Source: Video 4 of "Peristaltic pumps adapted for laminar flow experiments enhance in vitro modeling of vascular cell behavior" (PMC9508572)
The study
The authors build pulse dampeners from syringe barrels and plastic tubes, fit them to a commercial peristaltic pump, and test how the fluid and cultured endothelial cells behave with and without them.

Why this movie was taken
It is part of the check of the flow itself, filmed at the level of the cells. Human umbilical vein endothelial cells (HUVECs) were plated on a gelatin-coated channel slide (µ-Slide I 0.4 Luer, 2.5 × 10^5 cells per slide) in full medium. Dampeners are fitted at the inlet and outlet of the pump head. A companion movie shows the pump without dampeners. Single brightfield panel, no fluorescent marker, EVOS M7000 microscope; 633 frames at 30 frames per second, 21.10 s in all. The pump was slowed to 4.4 mL/min (15.9 mL/min in experiments) to make liquid movement easier to see. Scale bar 275 µm. Flow direction is not stated for this movie.

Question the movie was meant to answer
With dampeners fitted, what motion of the fluid, if any, can be seen at the level of the cells, and how does it vary over time?

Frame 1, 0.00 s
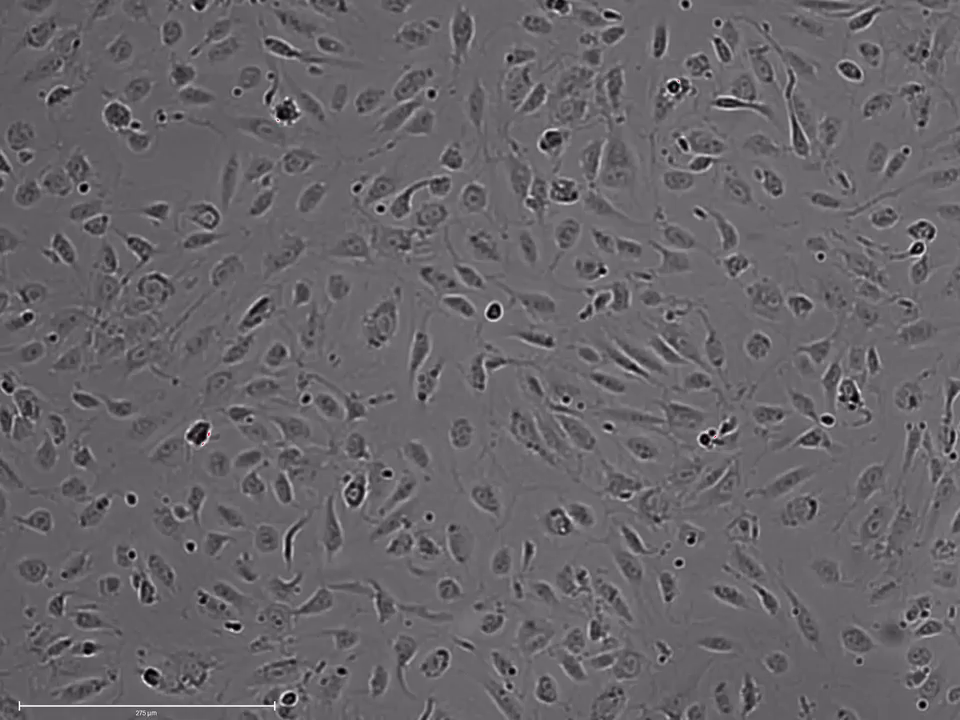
HUVECs, the endothelial cells that line the umbilical vein, are attached to gelatin on the floor of a shallow channel, with culture medium passing over their upper surface. In vessels, endothelium senses the drag of flow through junctional protein complexes, ion channels, integrins and the cytoskeleton, and distinguishes steady from pulsing shear. A peristaltic pump delivers fluid in pushes as each roller passes; the dampeners' trapped air should act like an elastic artery, storing each push and releasing it gradually. The movie asks how much pulsation still reaches the cells. From the slide's geometry, this slowed flow should give roughly 4 dyn/cm², against about 15 at the experimental rate.

Most cells are spread and anchored, with oval or spindle-shaped bodies, visible nuclei and thin processes reaching toward neighbours. They share no field-wide axis, only local parallel groups, so they show no sign of flow alignment, which in other endothelial studies takes many hours. Contacts look patchy, although lamellae too thin for brightfield may fill some gaps. Scattered rounded, refractile cells and small dark spheres are probably dying or loosely attached cells and debris. The clear medium is invisible, so drifting particles or swaying loose cells must reveal its motion; one frame cannot show whether it is moving.

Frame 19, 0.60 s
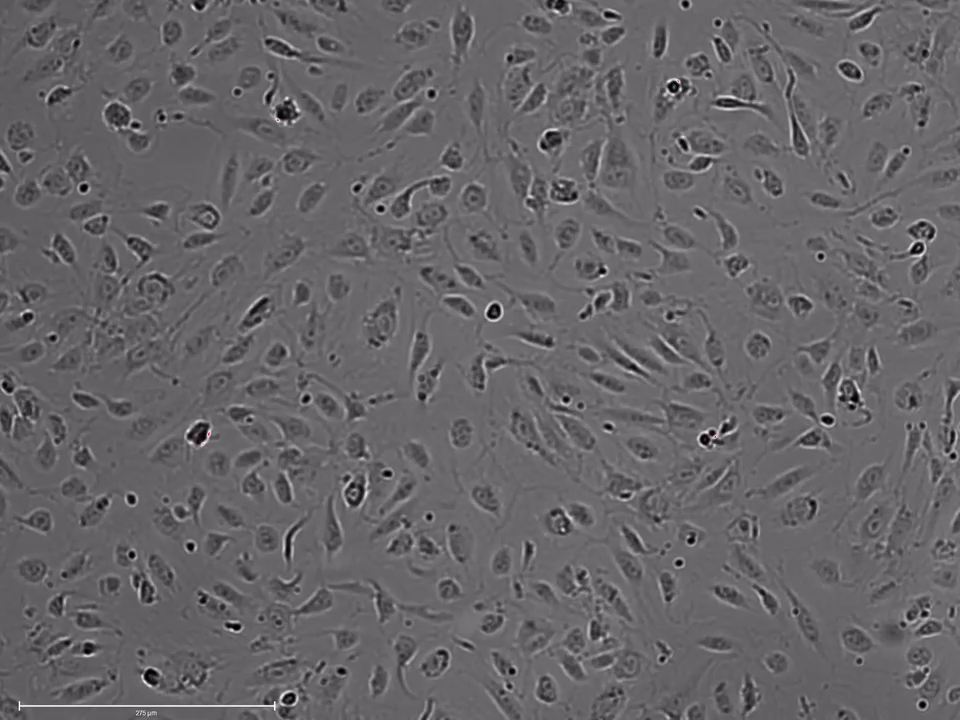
Medium is already streaming over the HUVECs, and suspended material shows it once the stationary cells are discounted: about 16 small dark particles, probably debris or cell fragments, cross in 0.6 s, each smeared into a short streak by its own speed. All travel one way along the field's long axis, from the end with a large, sparsely covered patch toward the opposite end. Most move at 1–2 mm/s and a few above 4 mm/s. Fluid speeds up with distance from the floor, so the slower particles are probably skimming within a few micrometres of the cells, as the estimated shear would predict, and the faster ones ride higher.

The spread cells, their thin processes and the rounded, refractile cells hold their positions. For spread HUVECs this says little about pulsation, because integrin adhesions and a tensed cytoskeleton should resist a few dyn/cm². Rounded cells, standing higher on fewer contacts, are better indicators, and none sways visibly. The interval may be shorter than one roller cycle, so steadiness is not yet shown.

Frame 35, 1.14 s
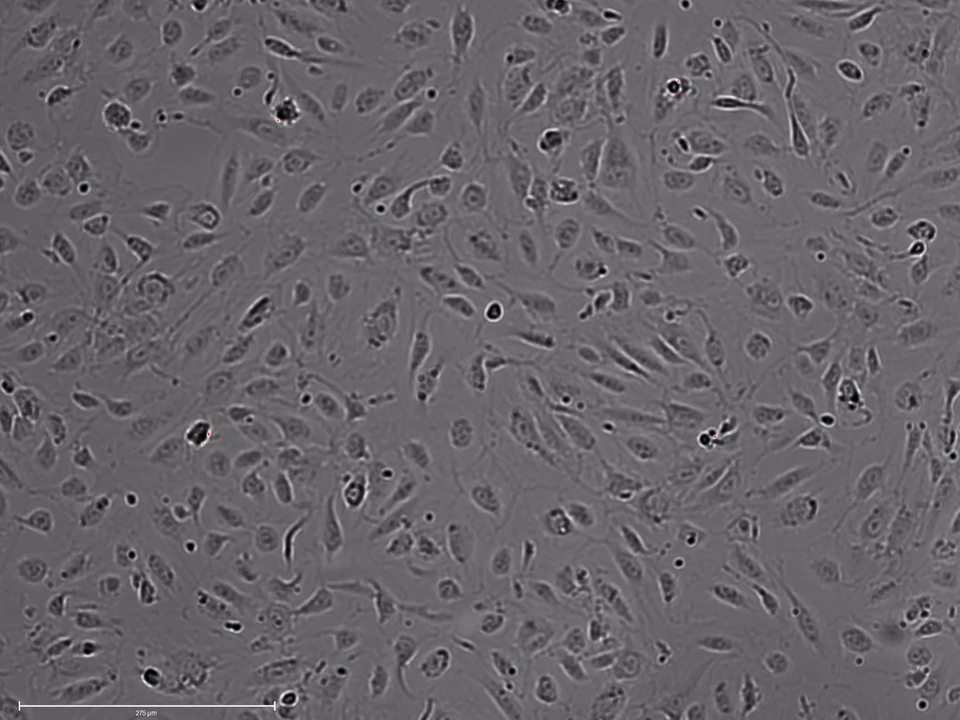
Medium keeps passing over the HUVECs in one direction, and near the end of this half-second it may be starting to slow. About 13 particles can be followed, most at roughly 1–2 mm/s. From about 0.9 s those in view begin to lose speed together, which a particle sinking toward the floor would do only by itself. A shared loss points to the fluid, as if the push from one roller were ending and the dampeners' air were beginning to supply the difference. With so few particles this is still a weak sign.

The endothelial layer gives no matching sign by eye. Spread cells, their thin processes and the rounded cells standing up in the stream neither tilt nor slide. Their adhesions therefore bear a drag that is present throughout, so absence of flow no longer explains their stillness. Just over one second has been followed, and a roller cycle could still be longer.

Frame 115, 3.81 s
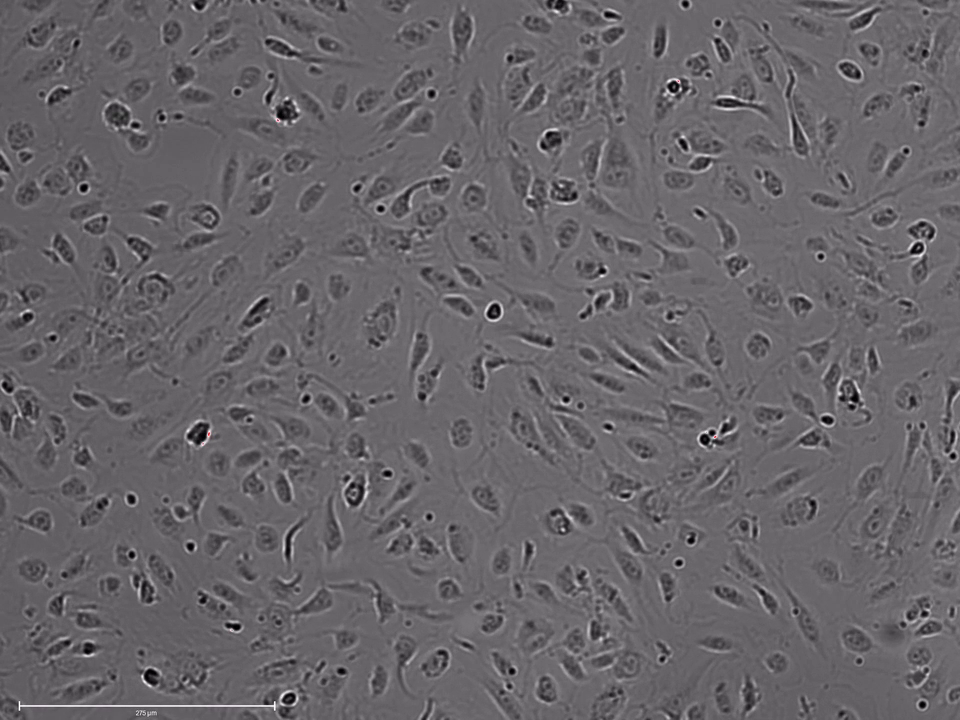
The medium slows and then partly recovers without stopping. Particles in view slow together until about 1.6 s, the whole slowdown since 0.6 s taking away roughly a third of their speed, although few could be followed. They regain some speed by 2.5 s and then change little. About 55 cross during the interval, all still moving the same way, and even the slowest keep a few tenths of a millimetre per second. This is probably the gap between two roller pushes, mostly filled by fluid that the dampeners' trapped air releases.

Two loosely held cells register the change. A rounded, refractile cell and a cell with a ring-like outline shift upstream by about 0.2–0.3 µm at 1.2–1.7 s, then creep slowly back downstream. That is far too small to see by eye, and fits cells that lean with the drag and recoil when it weakens. The spread HUVECs and most other rounded cells show no comparable movement, as expected of broad adhesions and a stiff cytoskeleton.

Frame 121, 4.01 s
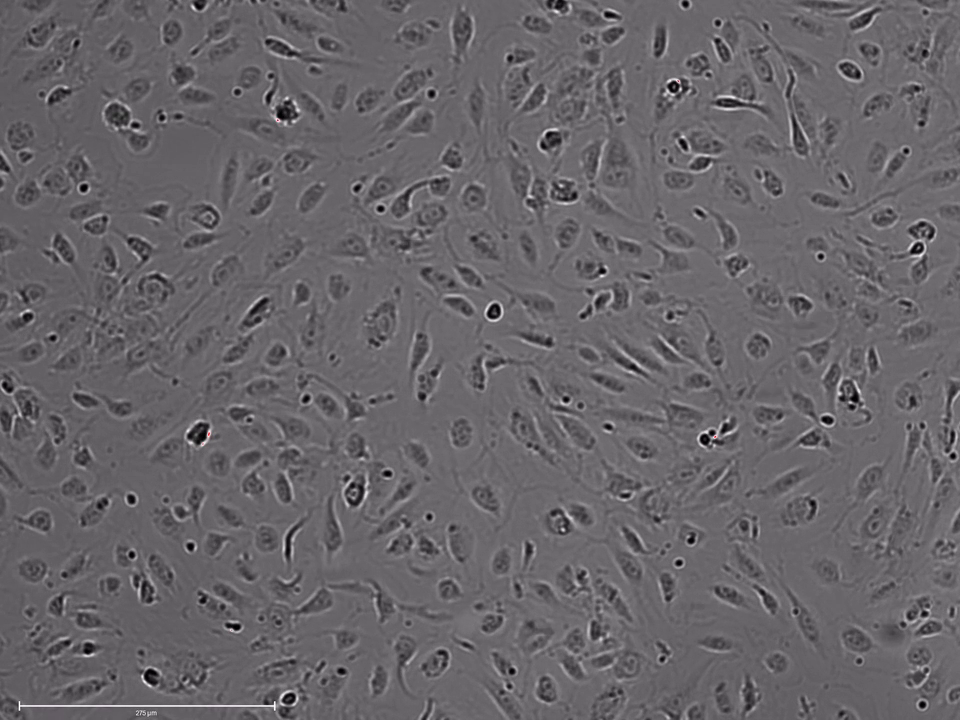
Medium flows steadily over the HUVECs in this short interval. About 15 particles can be followed, all in the direction seen before, at a median of about 1.5 mm/s with no shared slowing. The dark streak among the spread cells at 3.84 s is one of them: it moves at about 1.2 mm/s in regular steps, so it is debris in transit and not a compression mark. A longer streak, about 80 µm, crosses at 5 mm/s in the same exposures, keeping its speed to within a few per cent from 3.87 s.

Both particles are at the same point of the pump cycle, so height separates them: the fast one probably rides some 9 µm above the floor, and the slow one just over the cells. Streak length alone is therefore no pulse measurement, whereas one particle's speed over time is.

The spread cells, their processes and the rounded cells stay still while material passes, and 0.2 s covers only part of a roller cycle.

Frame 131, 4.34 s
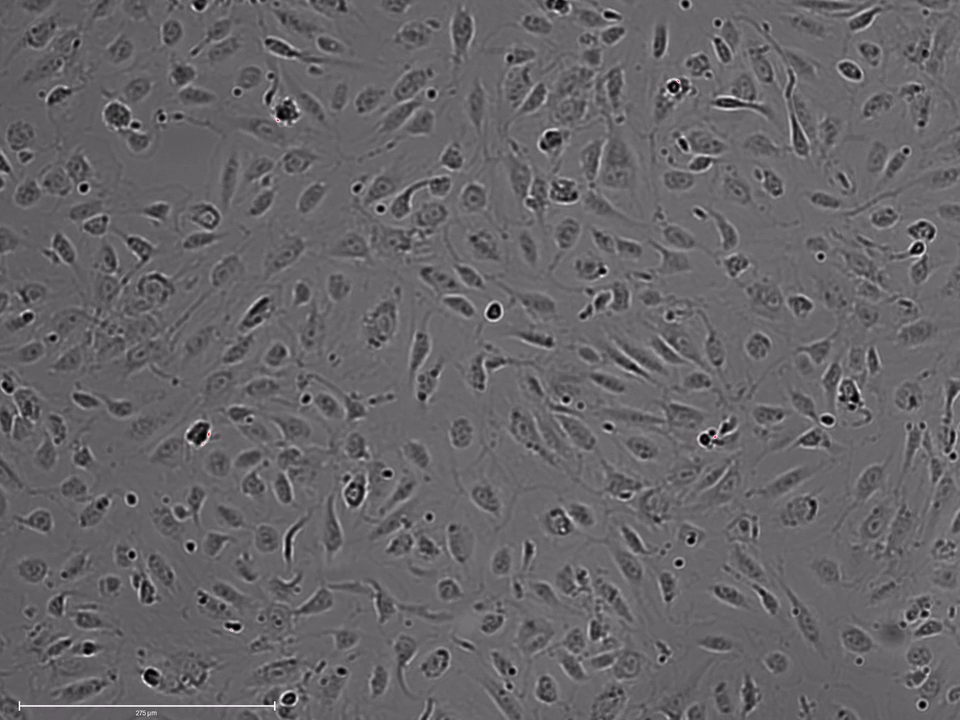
Medium continues over the HUVECs at an almost unchanged speed. About 16 particles cross in this third of a second, all in the established direction, with a median again near 1.5 mm/s. No shared slowing or surge is evident. The faint smears beside cells in mid-field at 4.24 s are ordinary members of this stream. Each is seen only briefly in one place because it moves some 100 µm between samples 0.07 s apart.

The endothelial layer stays still by eye: spread HUVECs, their long processes and the rounded, refractile cells keep the same positions and outlines. Since drag is nearly constant here, this stillness does not test how firmly the cells are held. It shows only that their adhesions balance a steady load. A third of a second says little about what happens when the next roller gap arrives.

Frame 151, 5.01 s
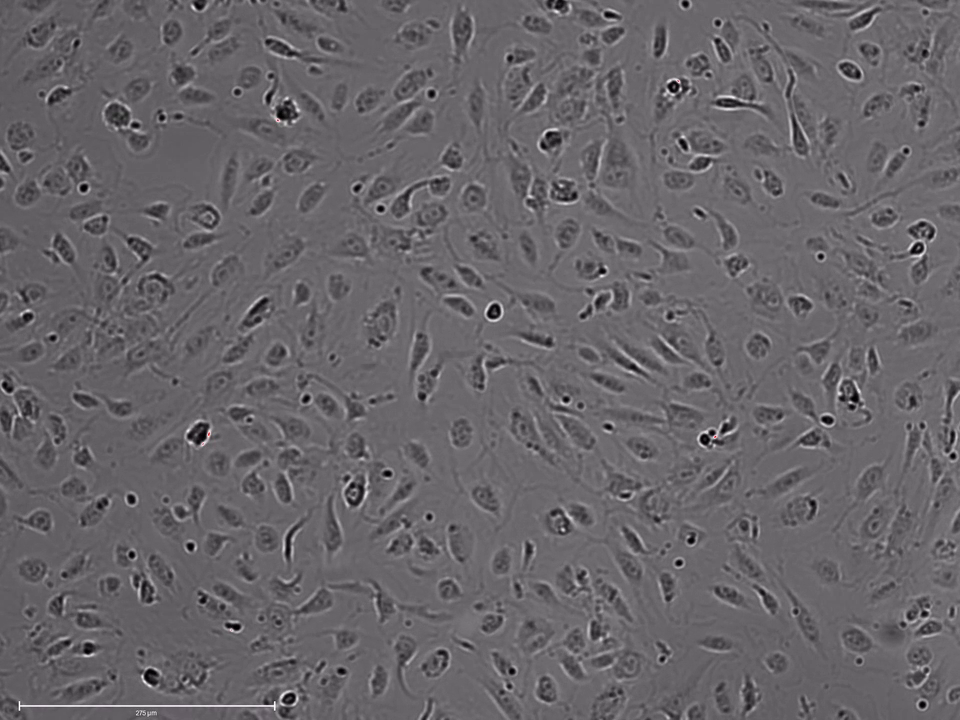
Medium keeps moving steadily over the HUVECs, perhaps a little faster toward 4.9 s, and begins to slow only at the very end of the interval. About 18 particles can be followed, all travelling the same way at a median near 1.5 mm/s. The two loosely held cells that recoiled earlier are again at their farthest downstream lean, displaced by a fraction of a micrometre, as if they had crept slowly under sustained drag.

Spread HUVECs, their thin processes and the other rounded cells hold the same positions and outlines, and none detaches. Their remaining attachments therefore bear the load. In other endothelial work, Src family kinases at cell junctions are activated within seconds of flow (PMC11294477), long before shape changes, so stillness in unlabelled cells does not mean they are failing to sense it.

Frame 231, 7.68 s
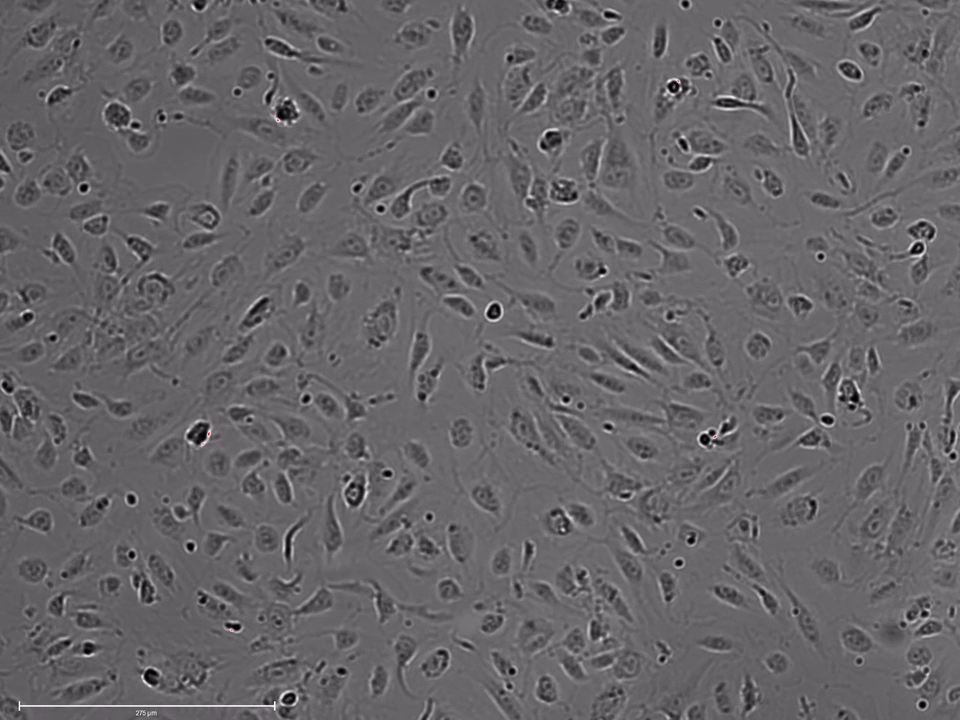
The medium slows again, this time unmistakably. Between about 4.8 and 5.6 s particles lose roughly 40% of their speed, and all seven followed through the change slow together. Particles sinking independently would not do this, so the fluid itself has slowed. It comes about 4 s after the first slowdown, which suggests one roller cycle of the pump. The flow neither stops nor reverses: about 59 particles cross in the interval, all in the same direction, the slowest at about 0.6 mm/s. Speed stays low until about 7.2 s, then probably begins to recover.

The same two loosely held cells recoil upstream by about 0.2–0.3 µm as drag falls, and afterwards creep back downstream. Their repeated movement is independent evidence that shear on the cell layer has changed. Spread HUVECs and their processes do not shift measurably, and the layer stays equally sharp, so the slide's floor is not visibly bowing under pressure pulses.

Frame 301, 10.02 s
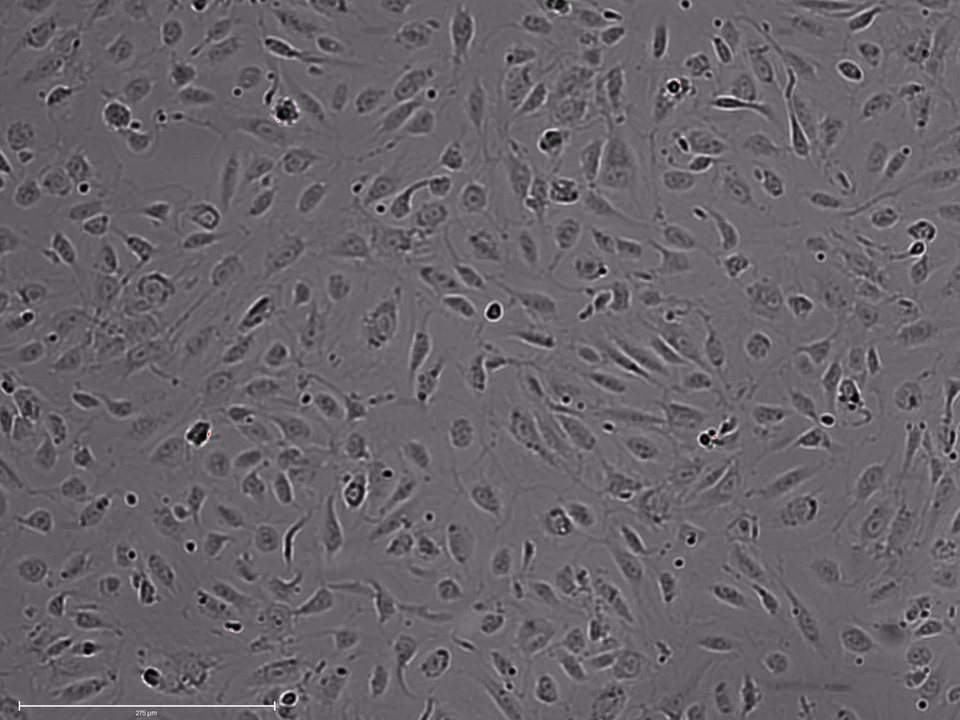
A third slowing of the medium, centred near 9.1 s, again follows the previous one by about 4 s. Before it, speed had recovered slightly, to a high near 7.9 s. Then particles lose about two-fifths of their speed by 9.8 s, a rough figure, with seven of nine followed through the change slowing. The regular spacing makes a pump cycle the likely cause. Flow continues in one direction throughout, carried by about 60 particles, so the dampeners leave a ripple rather than an interruption.

The two loosely held cells recoil upstream by a fraction of a micrometre once more, while spread HUVECs stay fixed.

The long, thin streak among the spread cells at 10.02 s is one particle that entered at about 9.88 s and crosses in line at roughly 5.6 mm/s, probably about 10 µm above the floor. It is no surge, since other particles in the same exposures move at ordinary speeds.

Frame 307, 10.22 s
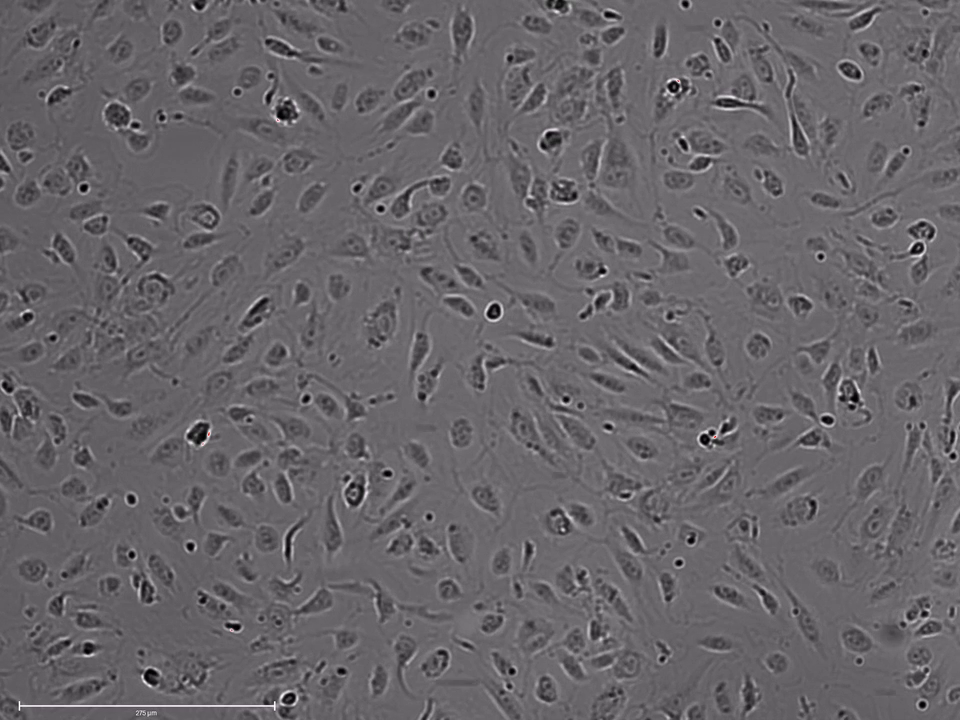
Medium carries about eleven particles over the HUVECs in these 0.2 s, all in the established direction, at a median near 1.5 mm/s. The fast particle behind the long streak leaves the field by about 10.1 s. Another, smeared to about 50 µm, follows close to its line at a nearly constant 2.7 mm/s and passes cells near the field's edge at 10.22 s. Particles in the same exposure that leave streaks of about 20–25 µm move more slowly.

Speed and streak length therefore rise together at one moment of the pump cycle, which is what increasing fluid speed with height above the cells should produce. No particle shows a change of speed that would mark a pulse here.

Spread cells, their thin processes and the rounded cells do not visibly shift. Flow passes with nearly constant drag over this short stretch.

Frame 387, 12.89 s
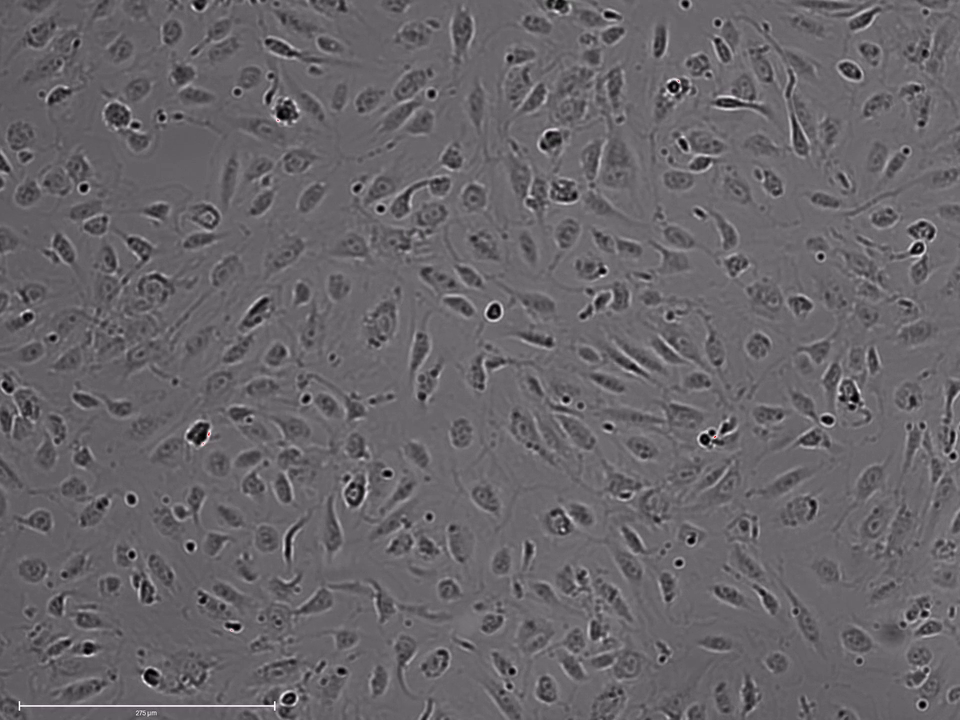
Medium flows over the HUVECs through a fairly even stretch and then begins another slowing. About 48 particles cross, all one way, at a median near 1.45 mm/s. Those followed show no consistent shared change from 10.2 s until just after 12 s, when speed is if anything slightly raised. From about 12.5 s they start to lose speed together, again several seconds after the previous slowing, as a roller cycle would predict. At 4.4 mL/min, a cycle near 4 s would correspond to roughly 0.3 mL per roller push.

The two loosely held cells creep slowly downstream by a fraction of a micrometre during the even stretch. This fits attachments that yield gradually under sustained drag, in contrast to their quick recoil when drag falls. Spread HUVECs, their fine processes and the other rounded cells keep their positions, and none detaches.

